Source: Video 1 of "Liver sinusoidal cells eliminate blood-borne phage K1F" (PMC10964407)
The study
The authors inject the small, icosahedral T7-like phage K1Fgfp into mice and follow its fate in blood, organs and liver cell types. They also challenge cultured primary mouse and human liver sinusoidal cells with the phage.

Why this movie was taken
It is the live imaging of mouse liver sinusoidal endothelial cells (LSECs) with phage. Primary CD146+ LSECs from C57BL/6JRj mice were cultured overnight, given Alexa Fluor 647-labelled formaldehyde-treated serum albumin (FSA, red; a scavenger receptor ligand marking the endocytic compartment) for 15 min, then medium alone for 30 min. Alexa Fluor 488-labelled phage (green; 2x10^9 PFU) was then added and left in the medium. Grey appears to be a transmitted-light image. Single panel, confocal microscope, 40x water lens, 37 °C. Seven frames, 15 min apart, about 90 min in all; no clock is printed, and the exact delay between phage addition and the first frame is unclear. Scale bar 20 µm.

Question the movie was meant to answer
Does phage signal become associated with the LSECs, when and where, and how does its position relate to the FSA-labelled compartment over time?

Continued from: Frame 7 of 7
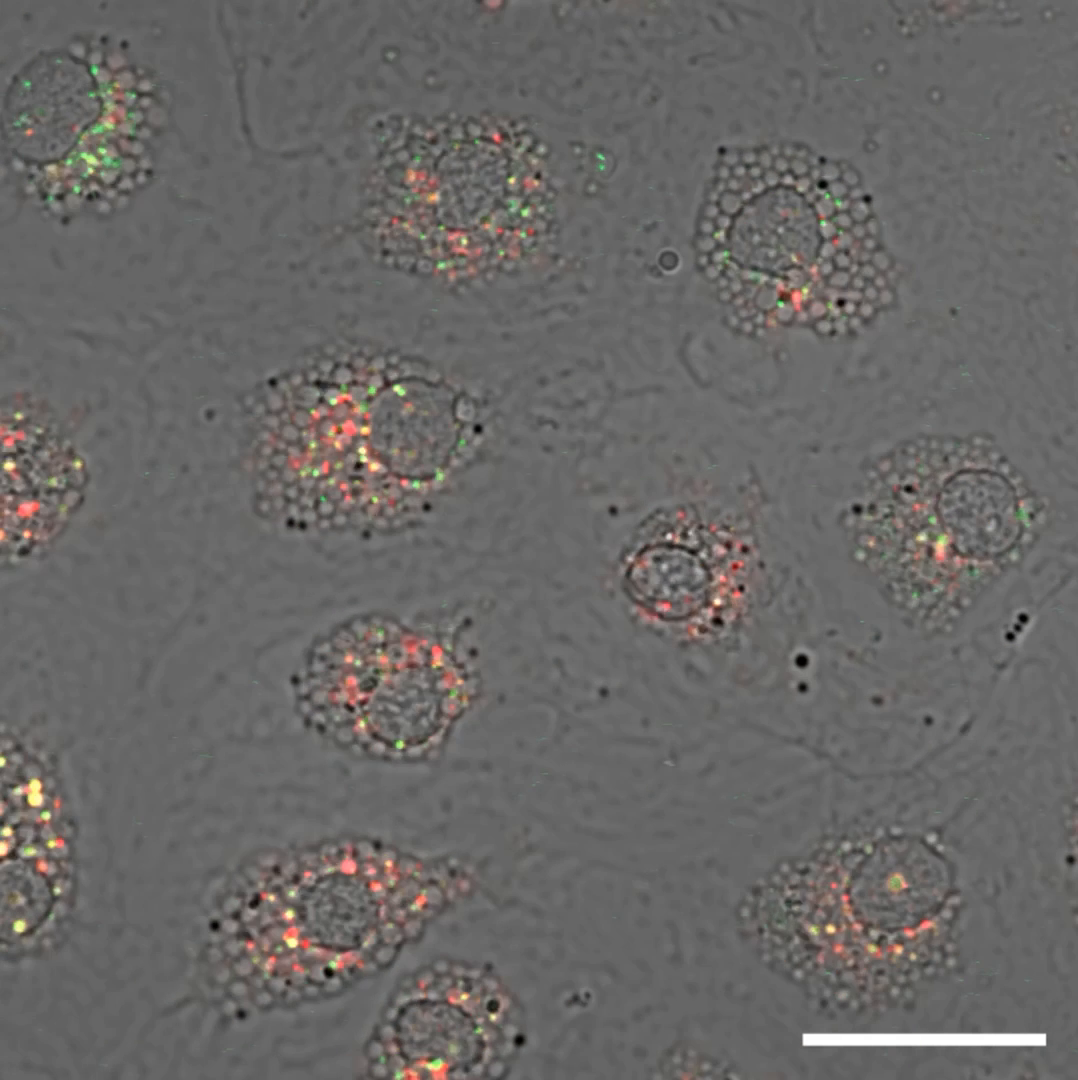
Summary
Liver sinusoidal endothelial cells clear blood-borne waste and small particles by endocytosis. Known from other work, stabilins and clathrin-coated pits carry FSA toward lysosomes over tens of minutes, and rat cells carry phage T4 into FSA-marked late endosomes and lysosomes (PMC6972739). Here the FSA pulse was already in vesicles, many beside the nucleus, at the first frame, while phage showed almost only as faint, scattered streaks. Within about 15 minutes compact phage spots appeared in several cells and the streaks fell to about a quarter. Spot numbers doubled by 30 minutes, then spots mostly brightened to 60 minutes. Accumulation paused around 75 minutes and resumed in several cells by 90. From the second frame on, about two thirds of phage spots lay on FSA, against roughly a quarter expected by chance; mixed spots became more numerous, but their share did not rise. Probably new phage enters repeatedly, and a steady part of it reaches endosomes that hold FSA. The cells stayed intact, with FSA still vesicular.

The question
Partly answered. Phage signal clearly becomes associated with the cells: compact spots are nearly absent in frame 1, present in frame 2, widespread by frame 3 and strongest in frame 7. It gathers in vesicle-rich cytoplasm, often beside the nucleus, and rarely over the thin periphery. Overlap with FSA exceeds chance from frame 2, grows in amount with the phage load, and stays incomplete, with large differences between cells. Internalisation is probable, supported by an FSA ring around phage in frame 7, but unproven, because a single plane cannot separate surface from internal phage or true mixing from stacked vesicles. The field also shifts by about 3 µm, exposing more of the cells at the left edge and inflating their apparent gains. The uncertain delay after phage addition leaves the true uptake time open.

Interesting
1. The small, compact cell near the centre keeps plentiful FSA but gains very little phage, and what it gains lies on FSA. It may lack a phage-binding receptor, or be stressed and have stopped endocytosis after the FSA pulse. The difference is clear, its cause unknown. A second FSA pulse in another dye, given with phage, plus a viability dye, would separate these.

2. The upper-left cell gathers much phage with overlap close to or modestly above chance, whereas about nine in ten spots mix in the lower-left edge cell. The upper-left cell's FSA is dim, so it may simply have little FSA to meet. However, the cell at upper middle has bright FSA and still mixes only about half of its phage spots, so endosome fusion or maturation may also differ. Confidence is moderate, as few cells are seen. Fast z-stacks with Rab5, Rab7 and LAMP1 markers would test this.

3. Most of the abundant pale, rounded vesicles lack obvious phage or bright FSA even at 90 minutes, though some carry a faint FSA-channel signal. They could be lipid droplets, or vacuoles largely outside this route. That most hold little cargo is fairly certain, their identity is not. A neutral-lipid dye, a lysosomal pH dye and a fluid-phase dextran would identify them.

